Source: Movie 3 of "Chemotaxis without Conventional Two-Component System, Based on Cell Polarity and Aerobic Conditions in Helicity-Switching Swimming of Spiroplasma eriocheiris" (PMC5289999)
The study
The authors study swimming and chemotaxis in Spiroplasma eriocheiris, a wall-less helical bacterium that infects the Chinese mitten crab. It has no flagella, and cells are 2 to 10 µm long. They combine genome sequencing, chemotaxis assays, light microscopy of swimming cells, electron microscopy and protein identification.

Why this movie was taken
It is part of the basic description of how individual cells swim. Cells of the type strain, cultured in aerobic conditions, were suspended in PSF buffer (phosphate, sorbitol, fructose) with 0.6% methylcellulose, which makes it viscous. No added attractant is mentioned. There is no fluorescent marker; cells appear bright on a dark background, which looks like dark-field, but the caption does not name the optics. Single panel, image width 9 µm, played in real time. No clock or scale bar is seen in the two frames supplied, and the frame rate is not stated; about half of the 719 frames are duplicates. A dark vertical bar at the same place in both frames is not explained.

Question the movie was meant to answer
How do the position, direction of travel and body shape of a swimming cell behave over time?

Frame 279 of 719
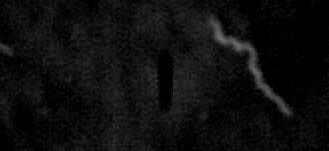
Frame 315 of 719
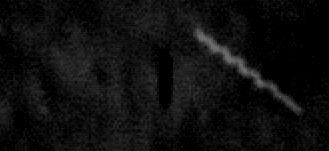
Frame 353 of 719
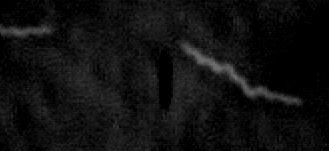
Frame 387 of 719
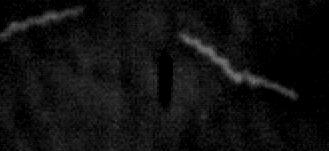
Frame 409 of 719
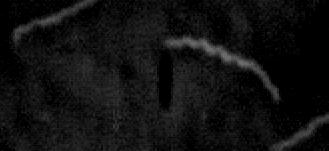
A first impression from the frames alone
Possible second gait: slow screw-like creep, forward or backward, with no sharp travelling kink. Seen (notes 7, 10, 16): in slow phases both ends shift about 0.5 µm while the helical turns stay almost fixed in space, so the turns travel along the body. No sharp kink moves. Established: a free swimmer has no net torque, so a single-handed helix cannot simply spin as a rigid screw. Inference: either two opposite-handed stretches counter-rotate, or the ribbon carries a helical wave along the body while the membrane surface counter-rolls. The second option would differ from kink swimming and would explain slow movement both ways.

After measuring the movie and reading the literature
Slow creep is probably ordinary kink swimming
Between sharp kinks this corkscrew bacterium slides through nearly motionless coils, but a sign change that looks like the border between its left- and right-handed stretches still travels along the body, so the creep is probably its ordinary swimming with a faint kink, not a second gait.

Two things limit this report. Everything rests on one tracked cell, and handedness was read only through a brightness proxy. Absolute handedness and surface rolling could not be tested.

The reader's main observation holds. In the three larger slow slides the turns of the left half barely move while the body slides 0.5-0.7 um (ratios 0.25, -0.16, -0.04; a rigid copy gives about 1). The tail third disagrees, with ratios of 0.41-1.24 and poor tracking. The phases are not clearly slow: the four claimed runs average 1.7-2.2 um/s (frame rate inferred from figure 4B). Nor is the behaviour special to them: turns stay within half the body's movement in 19 of 29 slide runs over the movie, and 449-467, with a plain bend, gives 0.01 and 0.07. In Movie 2 turns also did not follow the body in 8 of 8 windows.

Is there a hidden kink? My first bend tracking said so, but it was contaminated by the turns. With stronger smoothing, the visible bend in 243-257 rides with the body, in the reader's favour. Over the eight runs with a strong bend, six move it against the slide and two do not; few are truly fixed in space.

The test the claim needs is whether a border between opposite-handed stretches moves along the body. The brightness of rising against falling parts of each turn should change sign there. In 385-399 it does so across the bend, in 8 of 8 frames on each side. When a single border was fitted to every frame, it moved against the slide in 26 of 29 runs, against 14.4 expected by shuffling, and in 4 of 4 claimed runs. In 243-259 it can be followed by eye from about 70 px to beyond 110 px. Part of this could be brightness locked to the turns, which would give a slope near -1; the median is -1.84, but 557-563 (-0.57, r -0.41) is weak.

So the creep is probably ordinary helicity switching with a border too faint to see as a kink (about 82%, inference). Coexisting handedness, counter-rotation and reversal by backward kink travel are stated in the review PMC8432965, and the source paper links reversals to the switch travelling the other way. A single-handed wave with a counter-rolling surface keeps about 5%. Nakane 2020, the likeliest earlier record, could not be opened. What is left as new is small: a measurement of how still the turns are in one cell.

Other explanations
(1) Second gait: single-handed body with counter-rolling surface, about 5%. For: visible bend rides with the body in 243-257; one proxy sign over most of the body in 361-375, though the cell is at rest there. Against: border-like sign change moves in 4 of 4 claimed runs. No surface marker, so untestable here. 
(2) Two opposite-handed stretches counter-rotating (the reader's first option): this is the standard kink mechanism, not a second gait. 
(3) Passive drift or recoil, under 5%: turns lag the body with ratios near 0 in the left half, against a rigid control near 1; tail ratios of 0.41-1.24 are closer to drift. 
(4) Torque from a neighbour or surface, about 5%: no contact seen in 247-263; surface cannot be judged. 
(5) Tracking artefact, under 5%: slides are 15-35 px and lab kymographs show the fixed turns.

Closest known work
Nearest opened: PMC8432965 (review): opposite-handed stretches coexist, counter-rotate to balance torque, advance like a corkscrew and reverse when kink travel reverses. Same mechanism; what is left is only the measured near-stillness of turns in one cell and the faintness of the border in some phases. PMC9710875 (opened): frame-by-frame handedness with helix movement 8.8 +/- 2.8 um/s and rotation 12.0/s in Spiroplasma; same type of measurement. PMC6244147 (opened): S. citri, kink-driven moves then rest; whole-cell tracking only. PMC13310574 (opened): cites kink propagation of about 10 um/s. PMC7099143 (Nakane 2020, two chiral helices) could not be opened, so it is an unread lead and may already contain these kymographs.

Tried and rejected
Bend tracking in a check used too little smoothing: turns leak into curvature, so its 247-257 and 365-379 results are withdrawn. Regression in body coordinates is biased towards -1 by shared end error and is not used as main evidence. Width-based handedness proxy: noisier. Tail-turn tracking: unreliable. Frames 113-139 and after 676 left out because cells overlap; run picking also left out 583-613 (dark bar).

